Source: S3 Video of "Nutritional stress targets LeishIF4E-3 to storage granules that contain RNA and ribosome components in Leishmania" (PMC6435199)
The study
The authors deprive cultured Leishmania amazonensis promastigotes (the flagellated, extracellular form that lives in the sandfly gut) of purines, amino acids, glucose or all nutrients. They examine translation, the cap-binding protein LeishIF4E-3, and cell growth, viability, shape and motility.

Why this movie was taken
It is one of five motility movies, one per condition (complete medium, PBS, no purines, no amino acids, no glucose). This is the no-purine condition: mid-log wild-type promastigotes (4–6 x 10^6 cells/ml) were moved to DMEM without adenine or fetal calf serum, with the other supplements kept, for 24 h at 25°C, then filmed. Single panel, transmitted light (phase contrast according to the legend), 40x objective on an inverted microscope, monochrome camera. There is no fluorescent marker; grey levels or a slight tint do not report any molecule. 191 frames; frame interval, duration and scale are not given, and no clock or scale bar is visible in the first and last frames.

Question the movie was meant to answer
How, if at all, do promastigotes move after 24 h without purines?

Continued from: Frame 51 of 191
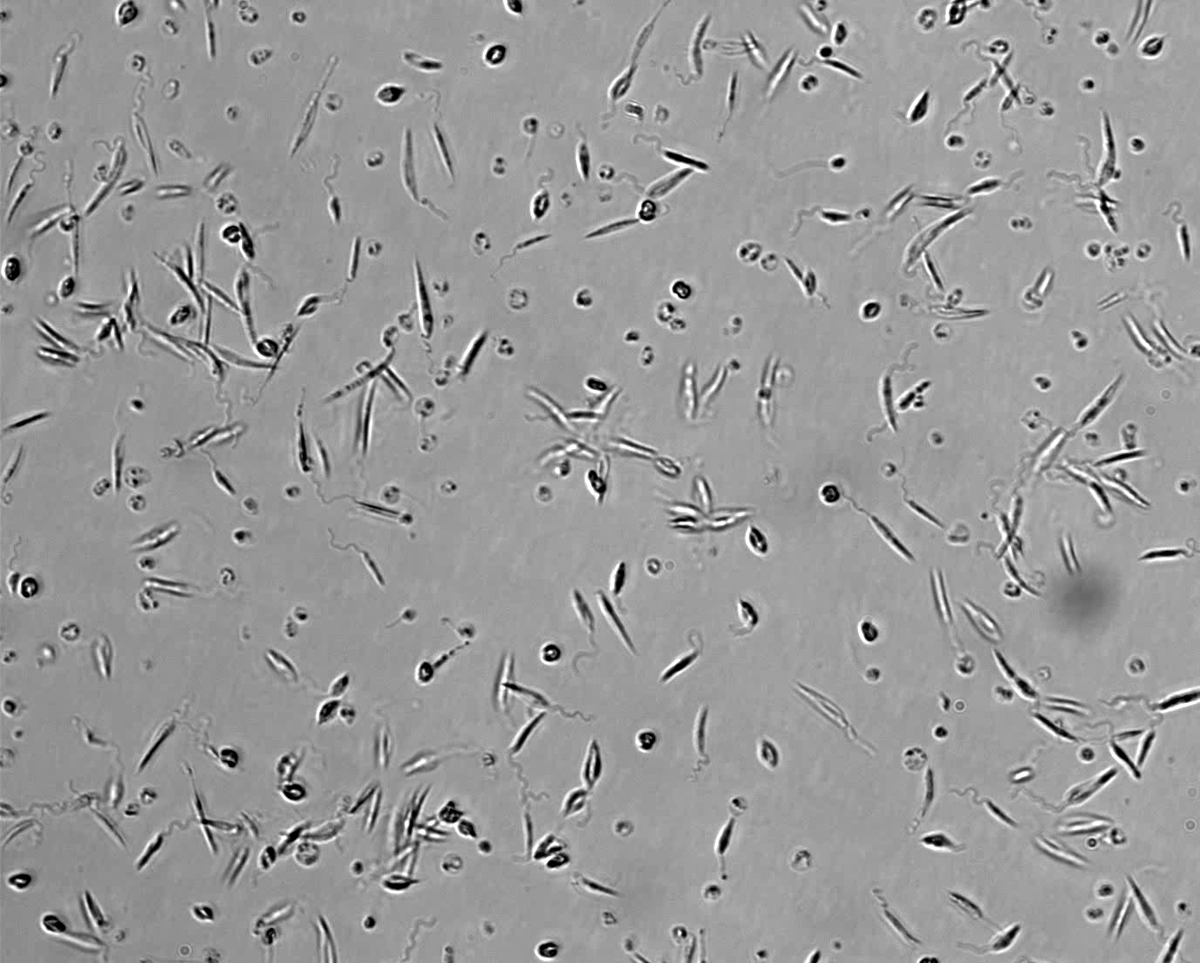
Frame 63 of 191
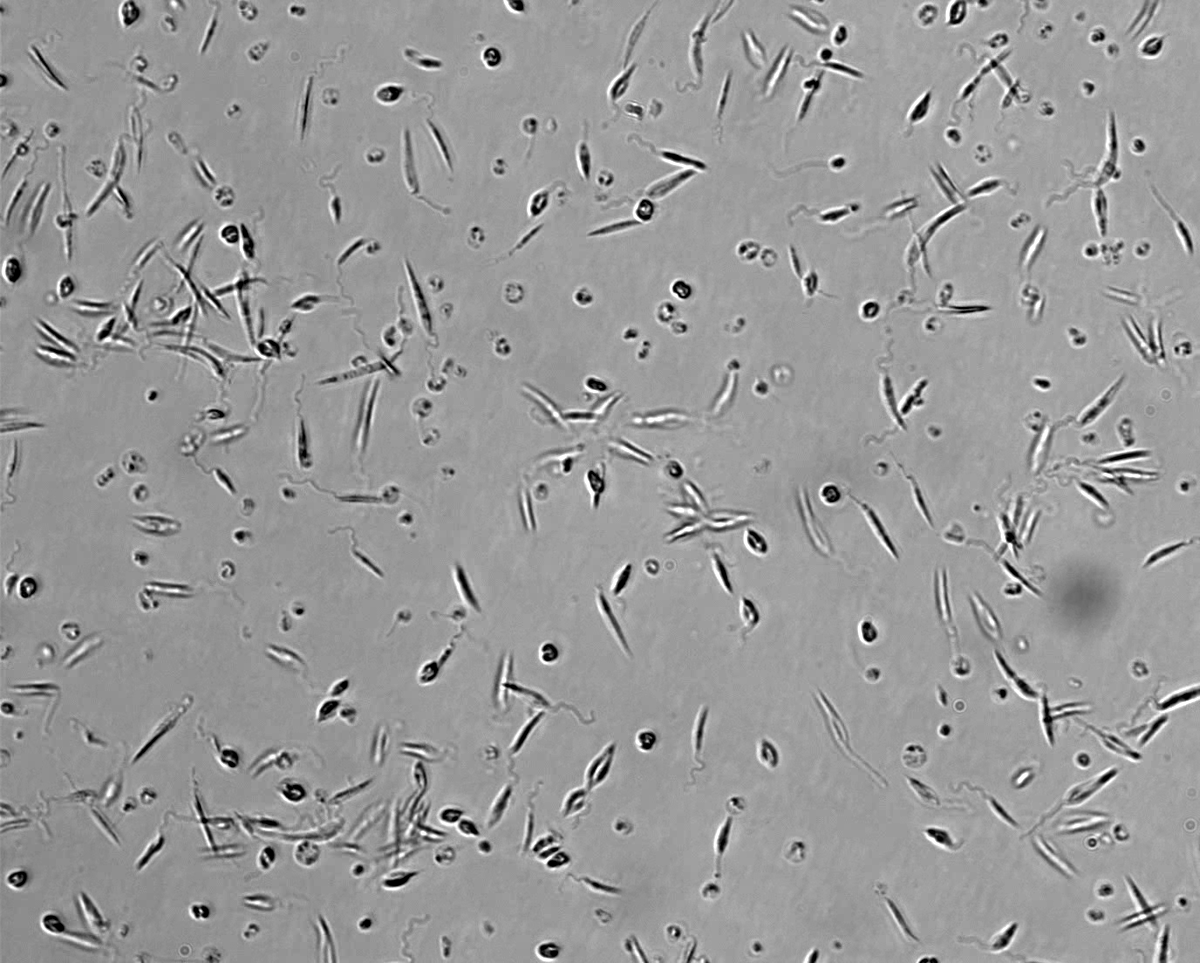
Starved promastigotes can sustain very long runs without being caught by the cells they pass. The dark spindle that first crossed the curved cell can be followed continuously to here; it now adds about four body lengths along a gentle arc, its axis turning with its path, for a total of nearly twenty since the movie began. Its pace is nearly constant, so dynein apparently keeps receiving ATP throughout. A faint thread ahead of the body fits flagellum-first travel.

The spindle beside the loose pair lingers for about two frames, then runs on for roughly five body lengths toward the lower clusters, so a short pause need not mean exhaustion. Another cell leaves its side-by-side partner, turns, and passes the T-shaped trio at the end of the central chain; the trio keeps its shape. The cell from the rounded pair, flagellum leading, turns upward past vertical near the four-armed fan after two brief hesitations. These headings differ, arguing against flow and showing no shared bias toward a cue.

Elsewhere, a narrow form with paired edges swings widely with little net travel. Its look matches single cells out of focus, so it is most likely one tethered cell, though two adherent cells cannot be excluded.

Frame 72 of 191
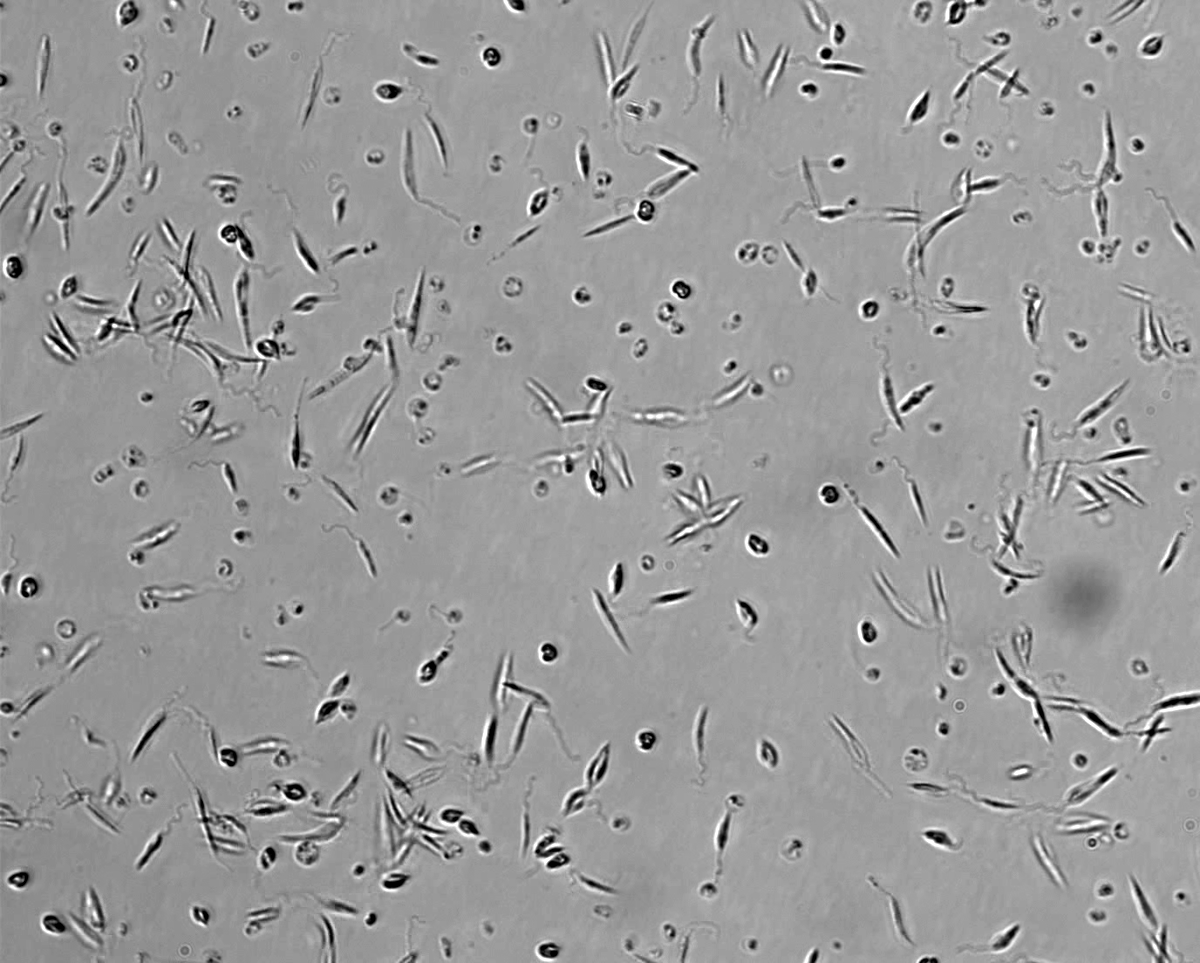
Purine-starved promastigotes keep swimming past and away from neighbours, again showing that contact need not trap them. The long-running dark spindle, now below the central chain, adds about three body lengths at a fairly steady pace, its axis swinging upright as it slides closely past a small branched group. The group stays in place, so dynein-driven propulsion apparently overcomes any adhesion or added drag there. A second traveller, the one that had paused at the loose pair, skirts the lower cluster along an arc of about four body lengths at an equally steady pace.

Contact can also be broken slowly: a spindle touching a round cell turns and pulls back about half a body length toward its flagellated end, while the round cell stays put. This fits flagellar traction on a weak bond.

A nearby cell with a long flagellum keeps changing its wave shape and pivots with little travel, so output remains uneven. The four-armed fan persists. The narrow form with paired edges still only pivots, giving no evidence of division.

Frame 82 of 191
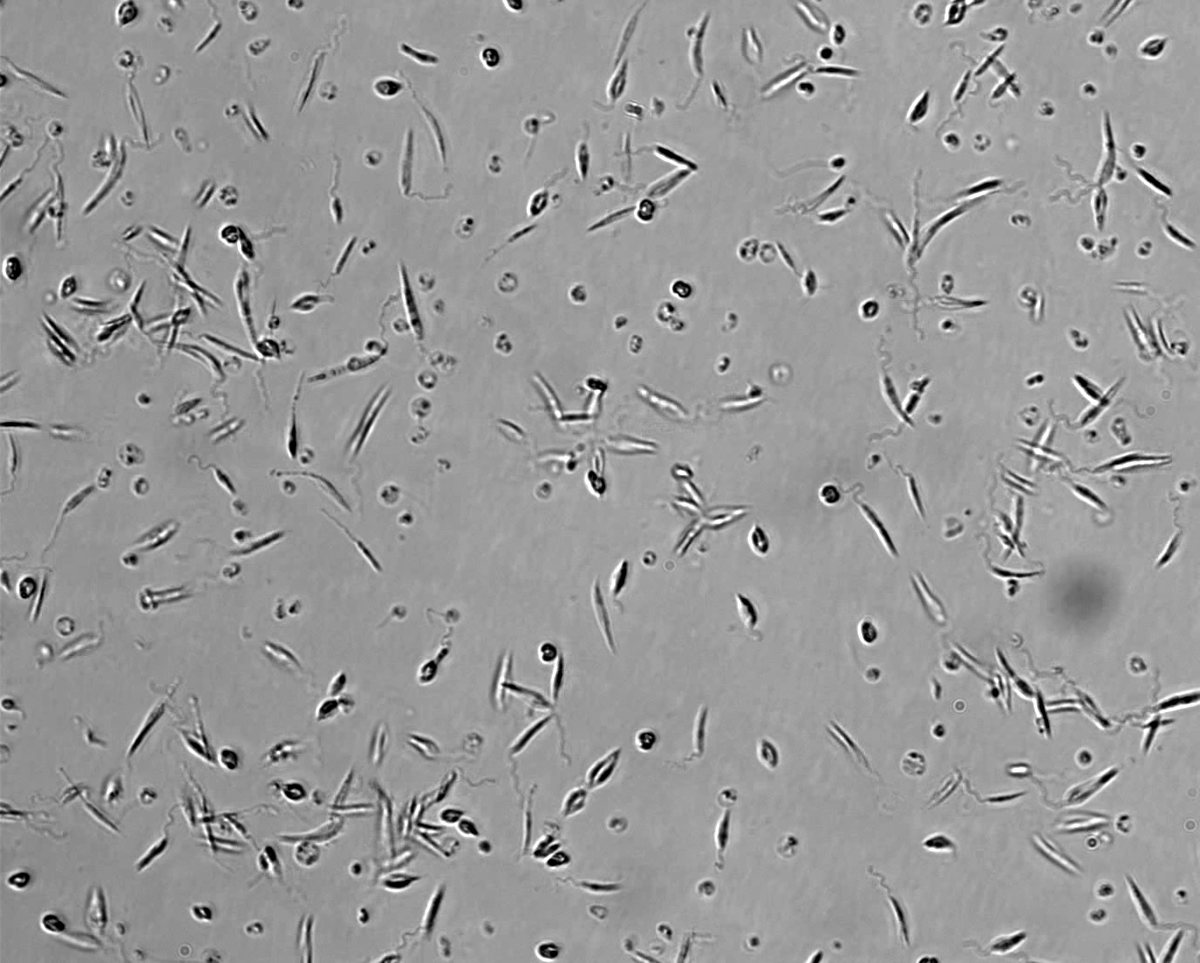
Purine-starved promastigotes still sustain directed runs, and the outcome at a neighbour varies. The spindle that slid past the branched group keeps going for about three body lengths at a fairly even pace, past the lower cluster to the edge of the field. The wavy flagellum it approaches there belongs to a resident cell at that edge. Its dynein has driven it for some twenty-five body lengths since the start, with slowing only at a crossing.

A second spindle, passing the narrow form with paired edges, arcs from nearly upright toward horizontal over about four body lengths. It crosses a cell with a long flagellum, which stays put and only reshapes its beat. A slender cell swims upward with its flagellum ahead and, within a couple of frames, changes from one dark body to paired pale edges, which shows that such outlines can come from a change of depth.

A third crosses a slender neighbour, advances about three body lengths, then slows and turns upright between a dark round cell and the branched group. Steric blocking or surface adhesion could stop it; loss of power is not needed to explain this.

The central fan's arms swing again but remain joined, supporting flexible end contacts. Many rounded cells stay still, so motility remains uneven.

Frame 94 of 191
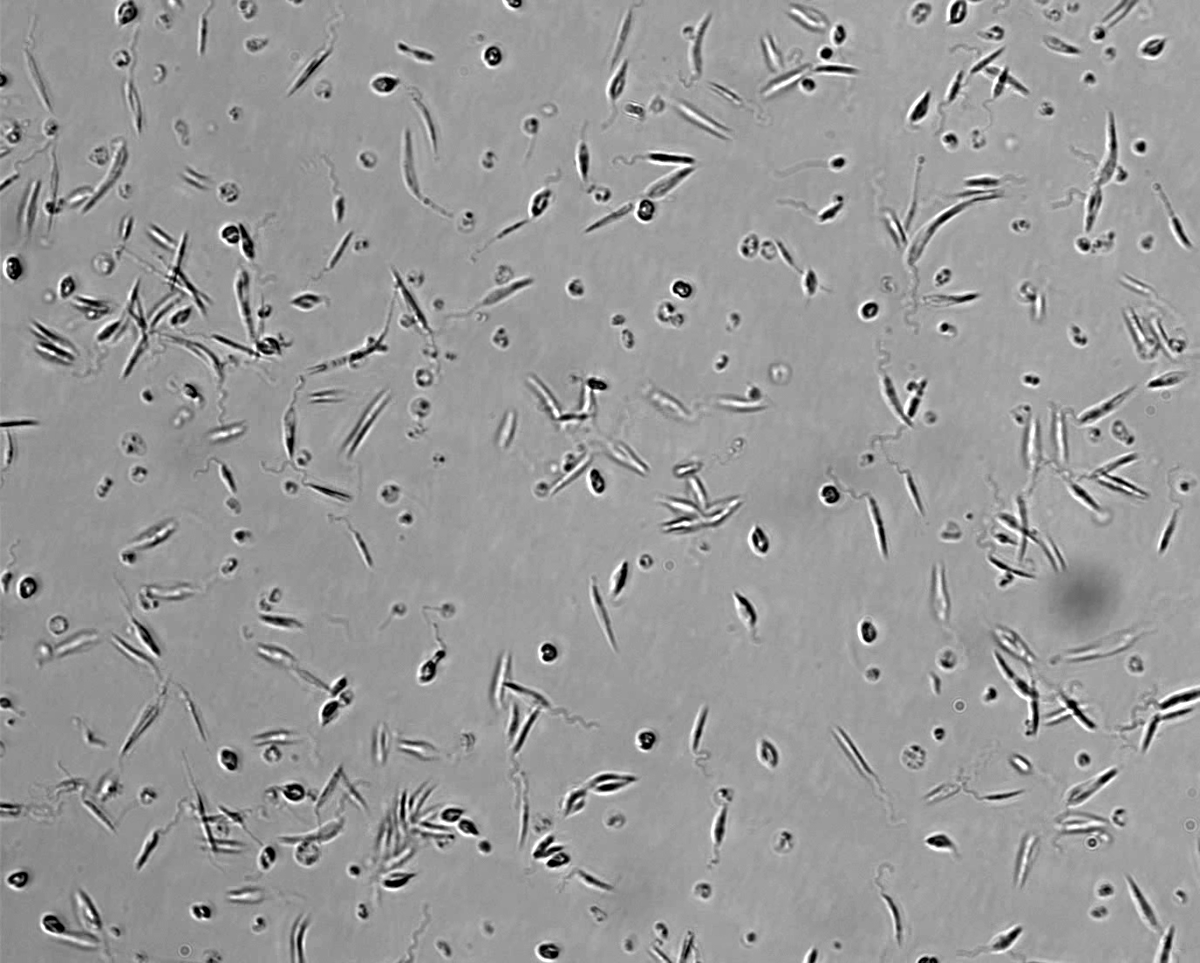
Purine-starved promastigotes steer through large turns without pausing. The dark spindle that had arced past the long-flagellated cell, flagellum leading at first, passes over a pale cell tipped by a round one, then bends about a quarter turn and reaches the crowded group beyond, covering roughly five body lengths. Its pace stays nearly constant through crossing and turn, so dynein probably keeps receiving ATP and driving forward waves. The pale cell barely shifts, so the swimmer may have passed at another depth. An asymmetric beat or drag near the glass could bend the path, without a stop or wave reversal.

Nearby, one cell arrives as another departs. A slender cell with a long leading flagellum swims up to a dark round cell and is lost behind it near the edge of the field. A paler slender cell already lying beside that round cell swings from upright to nearly horizontal, then swims away flagellum first and meets a third swimmer coming from a V-shaped group with its flagellum extended ahead. The departing cell had been resting, so a stationary cell need not be out of ATP.

Meanwhile, several nearby flagellated cells still beat almost in place, and the central fan folds some arms together but stays joined.

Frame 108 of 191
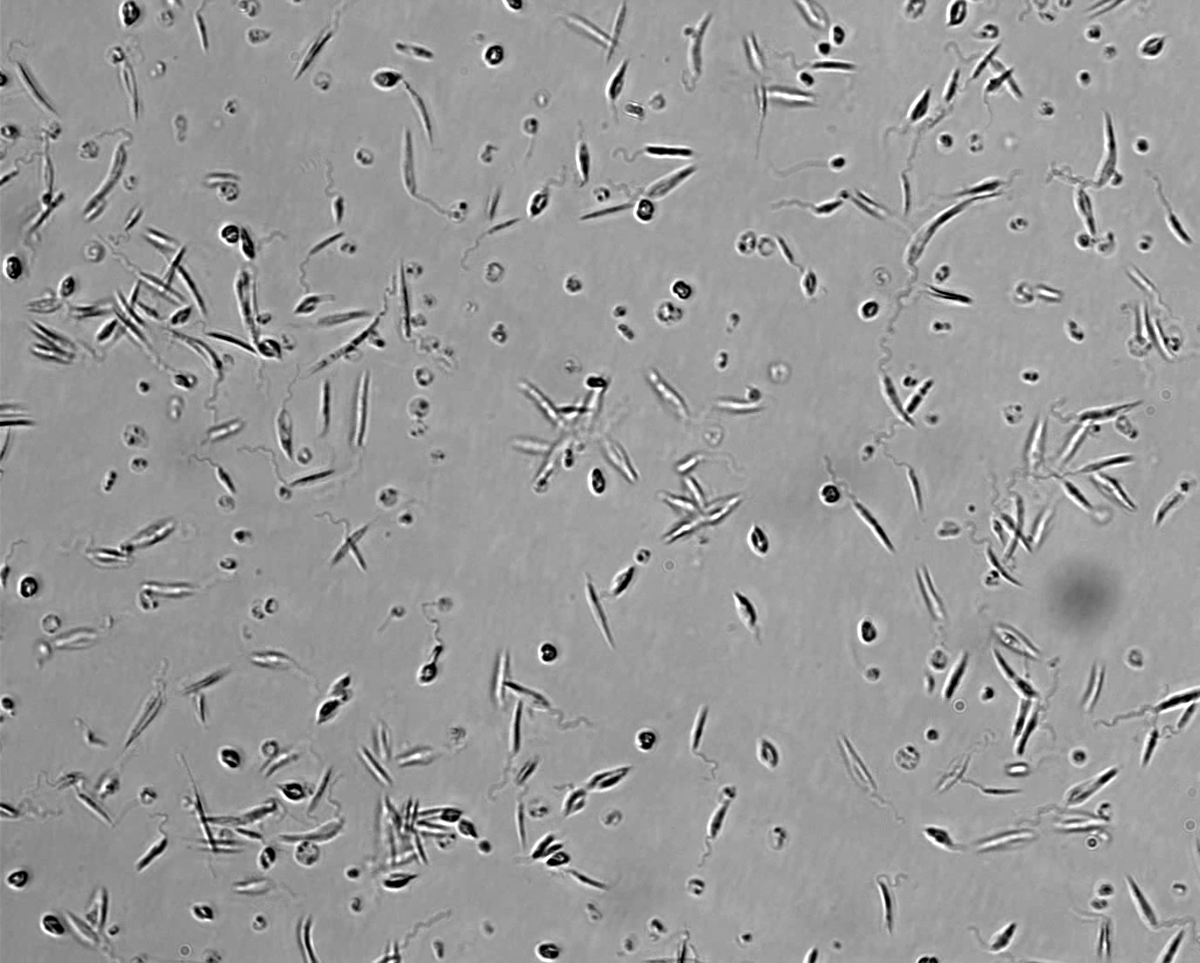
Purine-starved promastigotes still alternate between lingering at contacts and running. One slender cell stays beside a pale neighbour for nearly half the interval, then swims about two body lengths at a fairly steady pace and comes across a flagellated cell, forming an X. That pause did not prevent a later run, so resting cells need not have exhausted their ATP.

Two other spindles steer through broad turns. One, flagellum leading, curves away from the same pale cell and travels about six body lengths into the lower clusters. The other, the spindle that had reached the crowded group, passes straight through it, arcs over, crosses an upright cell and the end of a branched group, and finishes beside the narrow form with paired edges, also about six body lengths on. Crowds thus need not hold a swimmer. Asymmetric beating or drag remains a sufficient explanation for the turns. A paler spindle with its flagellum ahead runs about four body lengths nearly straight past another upright cell, without turning.

A further spindle advances only about one body length, then pivots against a pale cell, probably blocked or weakly attached. The narrow form swings upright in place, and the central fan holds together.

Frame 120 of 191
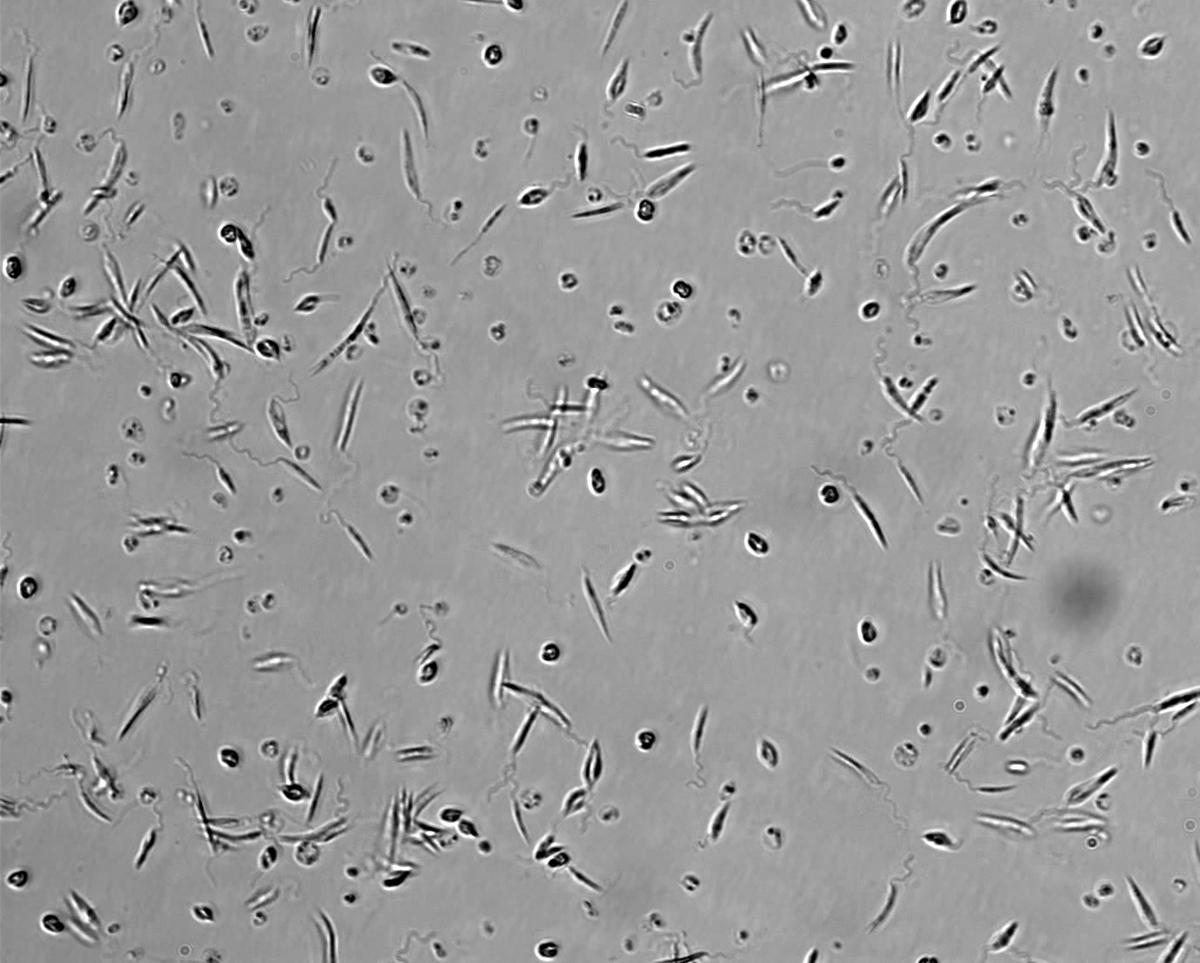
Purine-starved promastigotes still leave contacts under their own power. The X-shaped pair comes apart: one cell swims off flagellum first for about three body lengths, slowing as it bends from upward to downward travel, then speeding up. A pause in the beat or a brief change in waveform could explain the dip, so this turn differs from the earlier constant-pace ones. The cell also grows pale, probably by changing depth. Its former partner stays almost in place with its flagellum still bending.

The spindle beside the narrow upright form moves on, crosses a long-flagellated cell that stays put, turns about a quarter turn and overlaps a pale stout cell, covering about five body lengths. A third leaves its V-shaped partner, runs steadily for about three body lengths past a pale cell, then slows and pivots at a dark pair. Contact probably limits its progress there, since dynein powered it until then. Far from these, a dark spindle enters the crowd near the blurred spot and one most likely the same emerges beyond it. The central fan's arms swing but remain joined, so motility stays uneven.

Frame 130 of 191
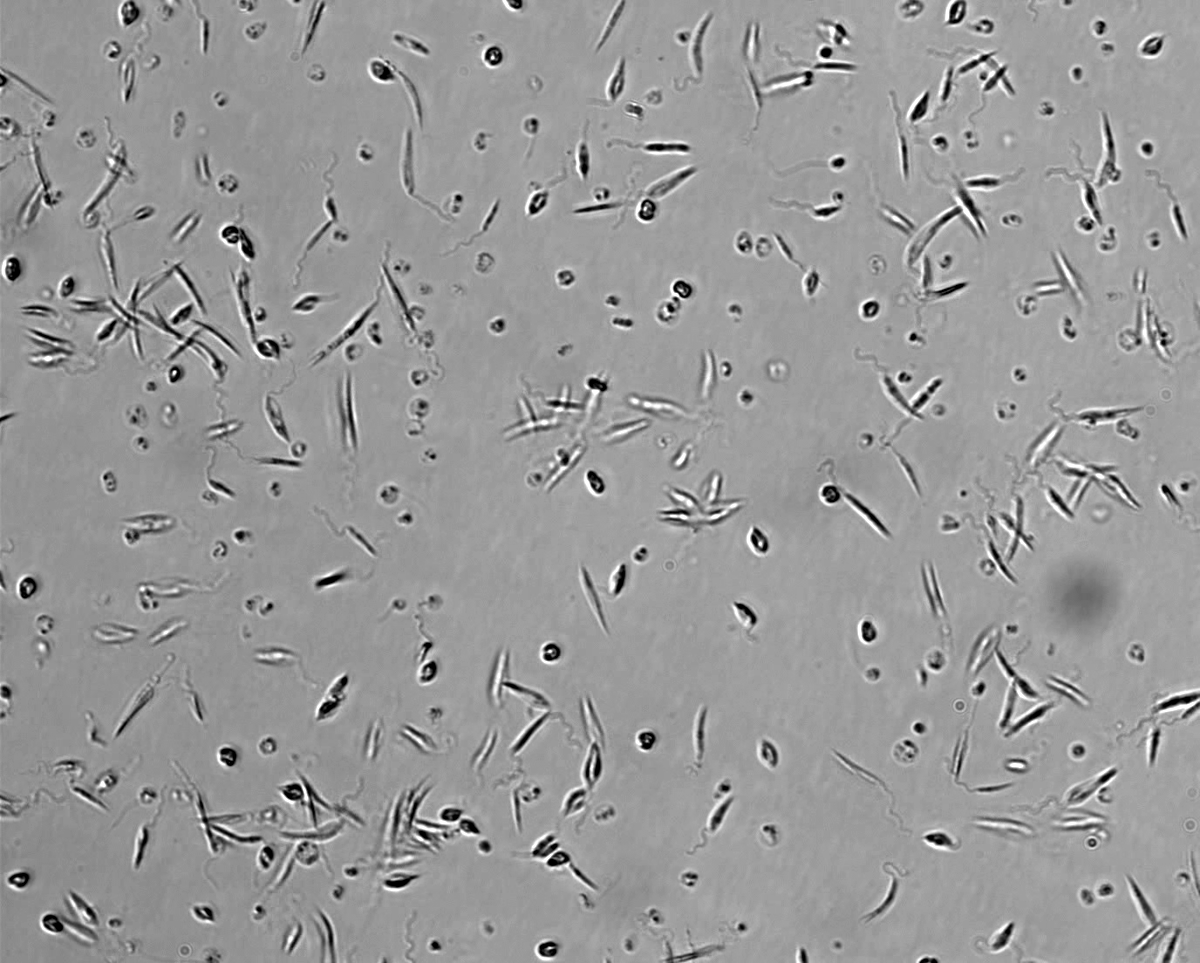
Purine-starved promastigotes still turn flagellar beating into steady, self-steered travel. The slender cell that had reached the pale stout cell leaves it now, swims upright, then arcs away for about four body lengths into the crowded chain to the left of the central group. Below it, a dark spindle runs a similar distance along a gently bending path, with its wavy flagellum ahead. Both cells keep a nearly constant and broadly similar pace, so their dynein probably receives ATP without obvious interruption. Their different headings and the almost stationary pale cell argue against flow.

A third spindle leaves the crowd near the blurred spot and swims about four body lengths, flagellum leading, until it crosses the long, curved cell.

Neighbouring long-flagellated cells again change waveform with little travel; one swings its body nearly horizontal. The narrow form with paired edges pivots upright, giving no sign of division. A small cluster near the central group opens its arms like a star while its bases stay together, supporting flexible, hinge-like end contacts.

